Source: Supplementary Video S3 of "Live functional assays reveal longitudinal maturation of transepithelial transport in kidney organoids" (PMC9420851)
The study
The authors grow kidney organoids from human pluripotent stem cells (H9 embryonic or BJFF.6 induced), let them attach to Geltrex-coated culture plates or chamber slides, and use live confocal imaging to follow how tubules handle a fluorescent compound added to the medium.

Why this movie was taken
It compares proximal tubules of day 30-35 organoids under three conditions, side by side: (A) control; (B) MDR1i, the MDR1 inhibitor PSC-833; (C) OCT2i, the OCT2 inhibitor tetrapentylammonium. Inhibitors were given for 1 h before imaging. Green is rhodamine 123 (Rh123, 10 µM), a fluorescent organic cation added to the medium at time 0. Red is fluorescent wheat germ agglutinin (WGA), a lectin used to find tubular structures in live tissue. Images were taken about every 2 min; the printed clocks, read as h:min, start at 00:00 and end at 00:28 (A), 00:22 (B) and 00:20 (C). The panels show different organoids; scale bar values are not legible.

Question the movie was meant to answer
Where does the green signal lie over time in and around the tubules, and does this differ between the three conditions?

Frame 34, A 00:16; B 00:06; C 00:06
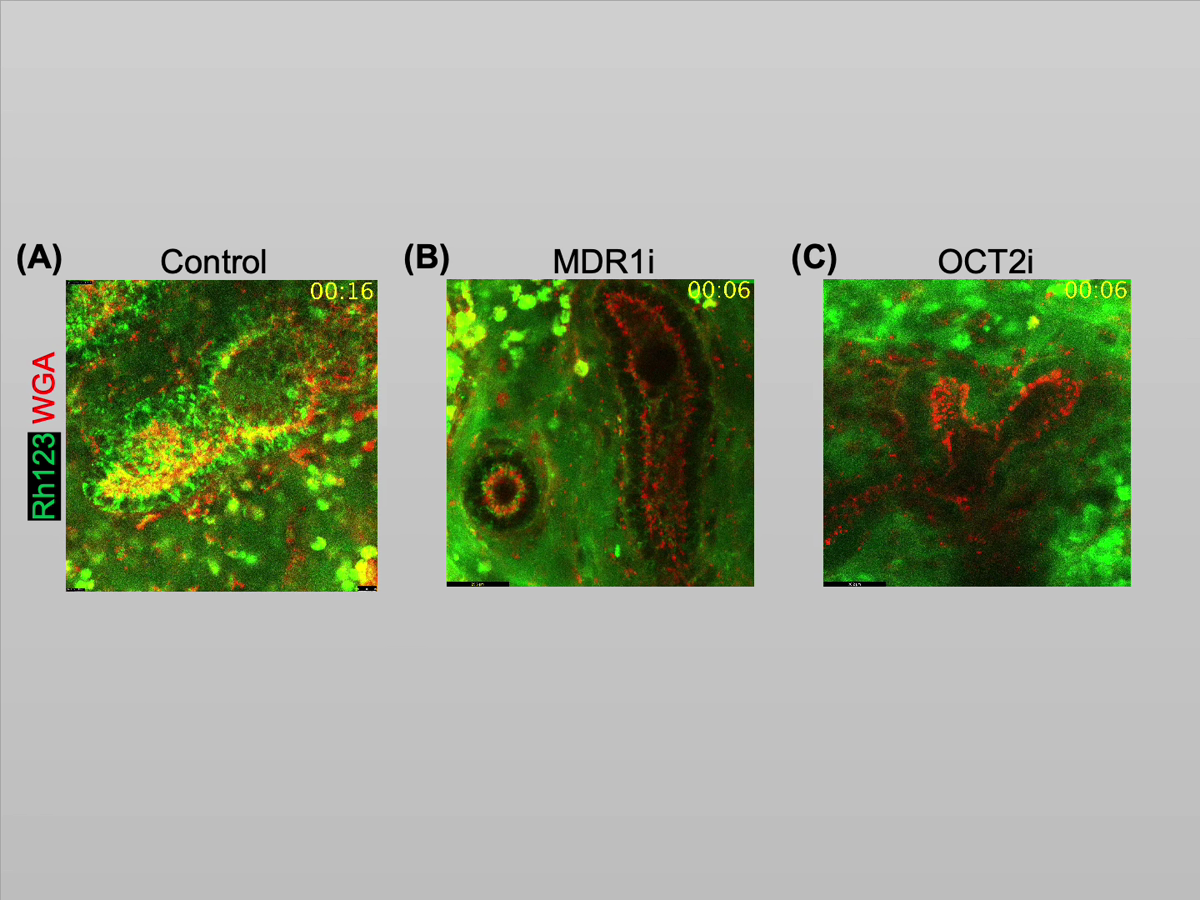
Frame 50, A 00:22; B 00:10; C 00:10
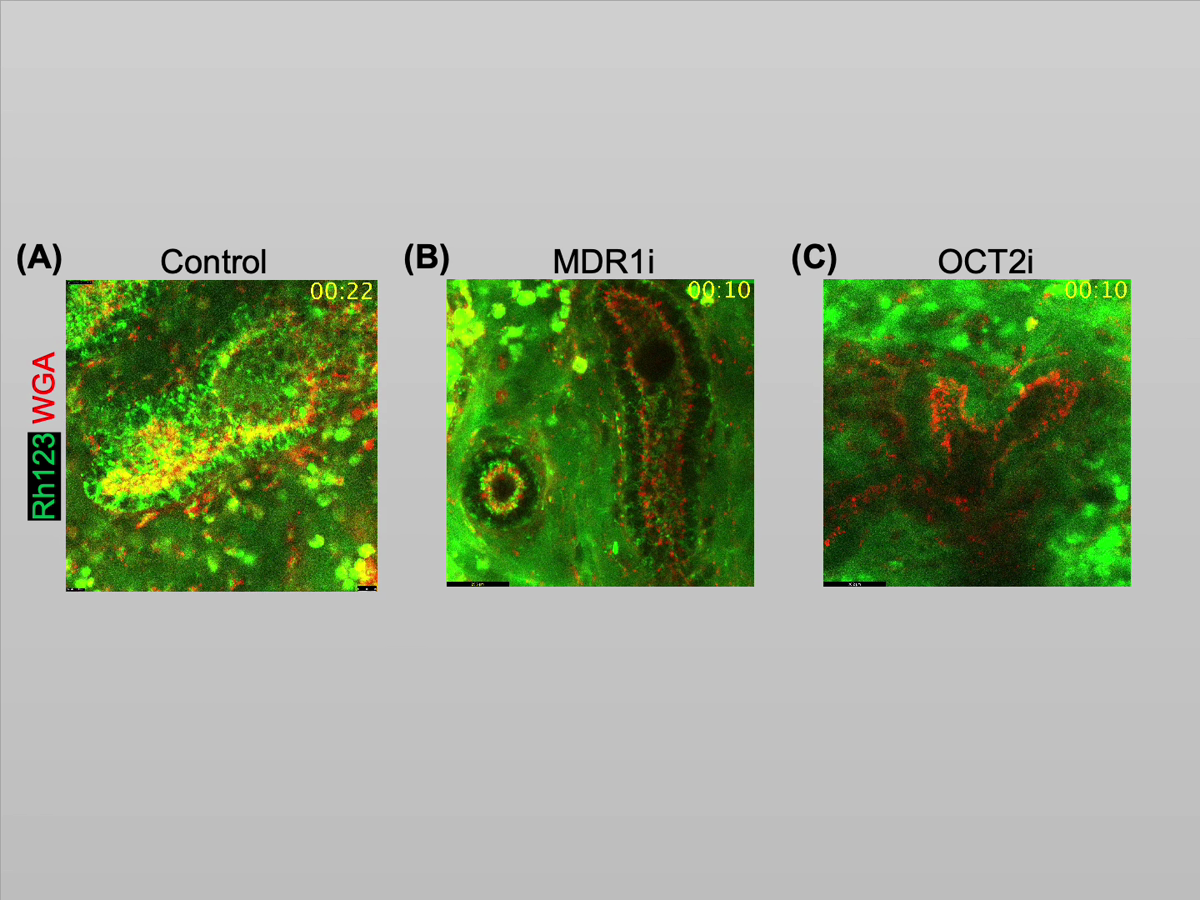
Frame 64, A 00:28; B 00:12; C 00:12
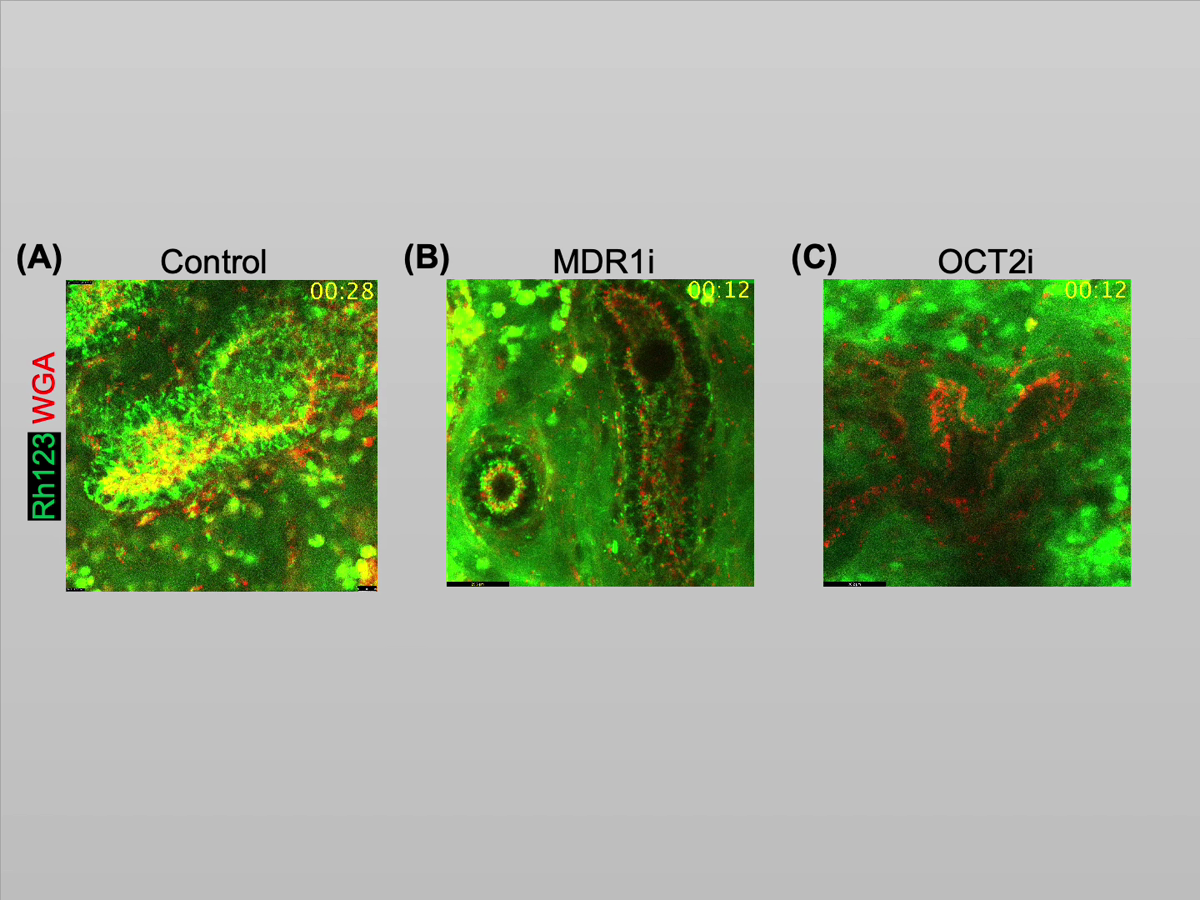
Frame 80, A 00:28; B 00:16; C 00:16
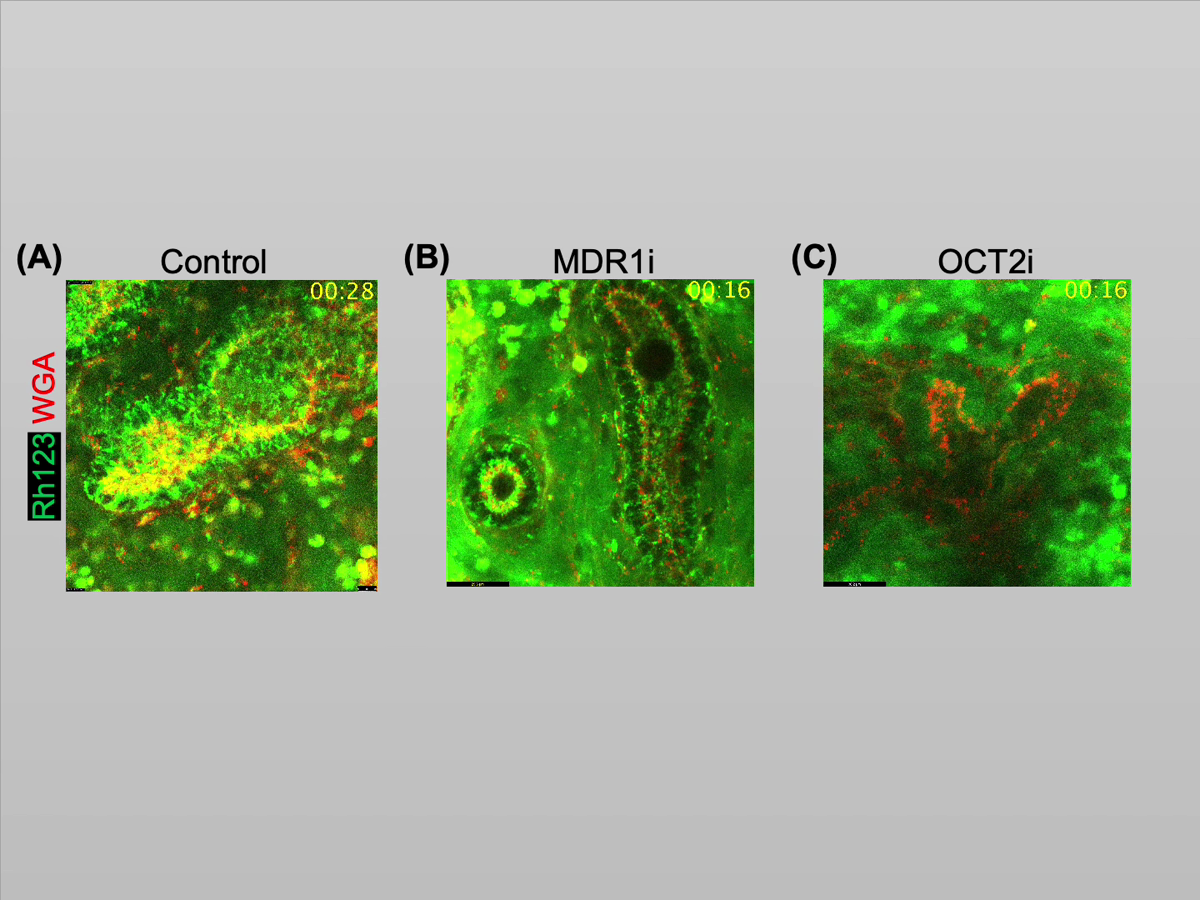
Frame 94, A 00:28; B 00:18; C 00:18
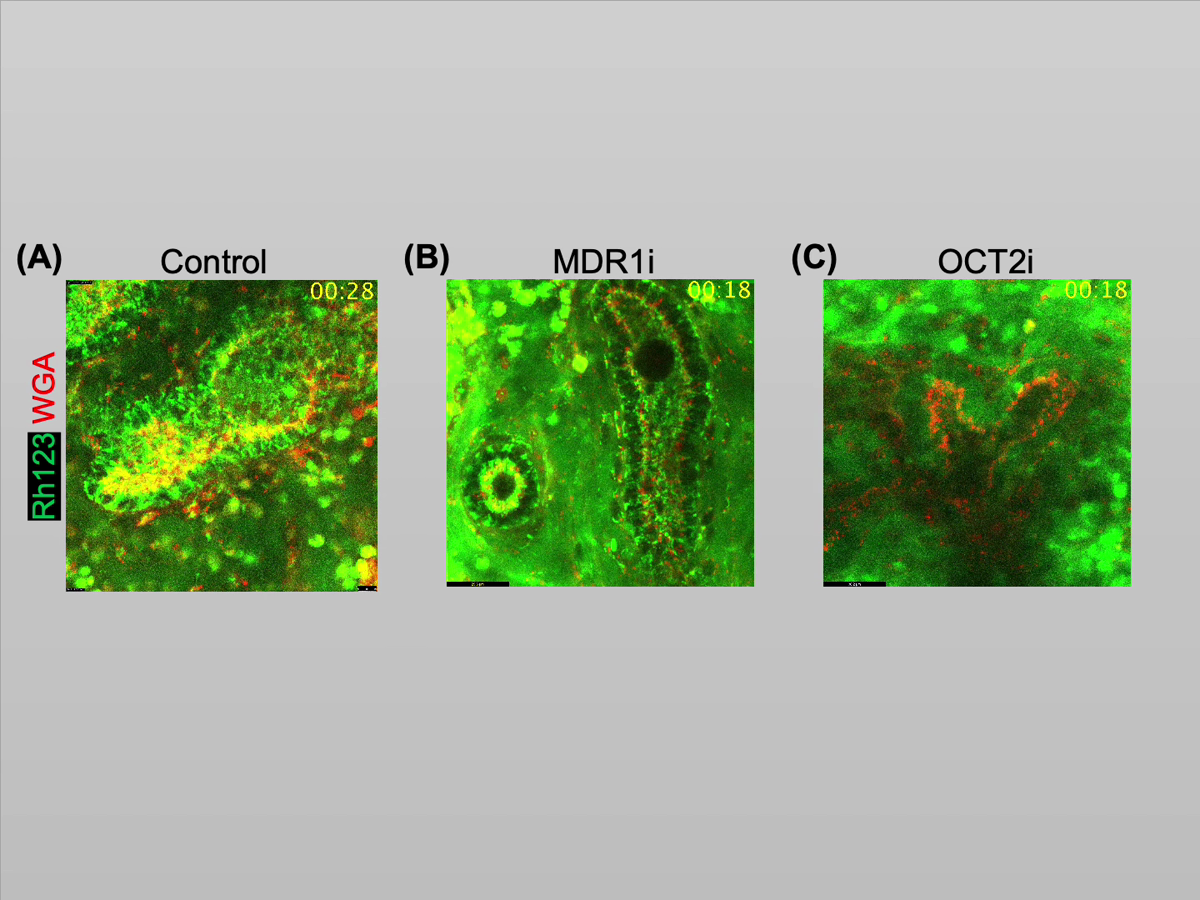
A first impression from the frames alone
Rh123 loads far more strongly on the apical side of MDR1-inhibited cells than on the side it should enter from. Seen: from about 4-6 min, spots cluster just outside and among the apical WGA puncta and fuse into a bright ring by 10-12 min. Basal-edge spots stay fewer and weaker, and a dark, probably nuclear, band lies between. Known: mature proximal tubule cells have abundant basal mitochondria, and OCT2 is basolateral, so a basal-first or even pattern would be the simple expectation. Inference: organoid cells may hold most of their energized mitochondria above the nucleus, an immature polarity, or the dye may enter subapical acidic or endocytic vesicles. It could also be held next to blocked MDR1. The compartment matters because it decides whether the bright ring reports failed export or organelle position.

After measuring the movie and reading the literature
Dye gathers near the lumen in kidney tubules
In the one cross-cut organoid tubule filmed with an MDR1 blocker, the dye rhodamine 123 collects in bright spots beside the lumen, as the authors already report; which structure holds the dye, and whether blocked export is the only cause, was not tested.

What was not tested comes first: no mitochondrial marker, uncoupler or endosomal marker was used, and no matched control exists for this tubule. The cause of the pattern is therefore open.

The observation holds. In the one cross-cut MDR1-inhibited tubule, apical spots cover 13% of their band at 2 min against 1% just inside the basal edge, and 50% against 17% at 10 min, with few spots in the mid-cell band. A basal band straddling the edge still gives 45% against 20%. Clipping is absent to 10 min, and the small apical circumference does not explain it, since total spot area is also larger apically. Two qualifications: total green, unlike spots, is not higher apically until 6 min, and spots lie on both sides of the WGA line, with the mean peak slightly luminal from 6 min.

The paper already reports it. The text places the dye in the subapical region under MDR1 inhibition, and Figure 4C shows this very ring, LTL-positive after fixing. As titled, the finding is not new.

The paper does not discuss which compartment holds the dye or whether the bias needs the inhibitor. Across seven walls of five tubules, apical spots outnumber basal-inside spots in 7 of 7 at 10-12 min, including 4 of 4 walls without inhibitor, where the ratio is about twofold. This suggests that blocked export is not the only cause. But the result depends on the basal band. If it straddles the edge, only the ring and the day 21 tubule stay apical; three walls are even and two reversed. The apical band may also catch luminal dye in uninhibited tubules. The ring is an extreme case, and the neighbouring long tubule, only patchily LTL-positive, is weaker.

My preferred explanation is inferred: the dye marks mitochondria lying above the nucleus, brightened by retention when export is blocked. Discrete spots, and threads in day 35 cells, fit, and membrane potential is an acknowledged factor in rhodamine 123 assays. Subapical vesicles remain possible; overlap with WGA did not exceed chance, in a weak test. Dye held only beside blocked MDR1 fits poorly with discrete spots but is not excluded.

The premise that basolateral entry should give basal-first loading is weak: a small cation crosses a cell in seconds, so 2 min sampling shows where dye is retained (established knowledge). Immature polarity is plausible but untested. The useful experiment is a potential-independent mitochondrial marker plus an uncoupler, with and without PSC-833. This is a modest caution about reading the assay, not a discovery.

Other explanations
1. Blocked export, dye held beside inhibited MDR1 (authors: uptake and movement to the apical side unaffected). For: the ring lumen stays darker than its wall; Fig 4E shows cytoplasm up, lumen low; the ring is the strongest case. Against as sole cause: signal is punctate and free dye should spread across a cell in seconds or less (established physics); 4 of 4 uninhibited walls lean apical in the strict band. But 3 of those 4 do not in the straddling band, so this rival is weakened, not excluded. 20% as sole cause.
2. Subapical endosomes or acidic vesicles. For: same zone as the WGA puncta. Against: no green-red pixel correlation above a rotation null (-0.06 to 0.14, null SD 0.12-0.14), a weak test in compressed video. 15%.
3. Small lumen crowding. Total spot area still about 5x apical at 4 min and 2.7x at 10 min; under 5% as main cause.
4. One-section or segment effect. The strength is peculiar to the ring; the long tubule in the same field is weaker or even. The fixed image shows the ring LTL+ and the long tubule only patchily LTL+. Likely (about 50%) for the strength of the bias; it can hold together with the explanations above.
5. Saturation or bleed-through: not supported for 2-10 min.

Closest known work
Nearest: PMC9420851 (source, opened): same tubule, same observation; explained by transport only. Left as new: only the weak apical lean without inhibitor in strict bands and the question of compartment.
PMC4932475 (opened, passages): says mitochondrial membrane potential contributes to Rh123 accumulation in P-gp assays, and cites Jouan 2014, whose title calls Rh123 a mitochondrial dye and OCT1/2 substrate; cell lines, no polarity.
PMC9569036 (opened, passages): kidney organoid proximal tubule EM with 'abundant mitochondria in the cytoplasm'; no apical-basal position in the passages read.
PMC10376999 (opened, term search only): Rh123 transport over an artificial proximal tubule; no hit for mitochond.
PMC11202273 (not opened, abstract only): organic cation transport in iPSC proximal tubule-like cells.
No paper mapping Rh123 or mitochondria apical vs basal in organoid tubules was found in ten searches of open literature.

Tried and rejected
Plain band means: dominated by surrounding haze; basal equal or brighter in most walls. First wall analysis with a fixed basal band: basal spots exceeded apical at 4 min in the long MDR1i tubule (0.15 vs 0.03 and 0.07 vs 0.00) and were nearly even later; with the band kept inside the edge it became even or apical-leaning. Which band is right depends on whether edge spots belong to the tubule or to surrounding cells, which the movie cannot settle. Green-red overlap: nothing above null. OCT2i panel viewed only, few green spots, not measured. Control panel A largely en face, not measured, so there is no matched control for the ring. Hand-drawn walls and uncertain edges (10-41 px in V2 upper, 10-39 in d21) limit precision.

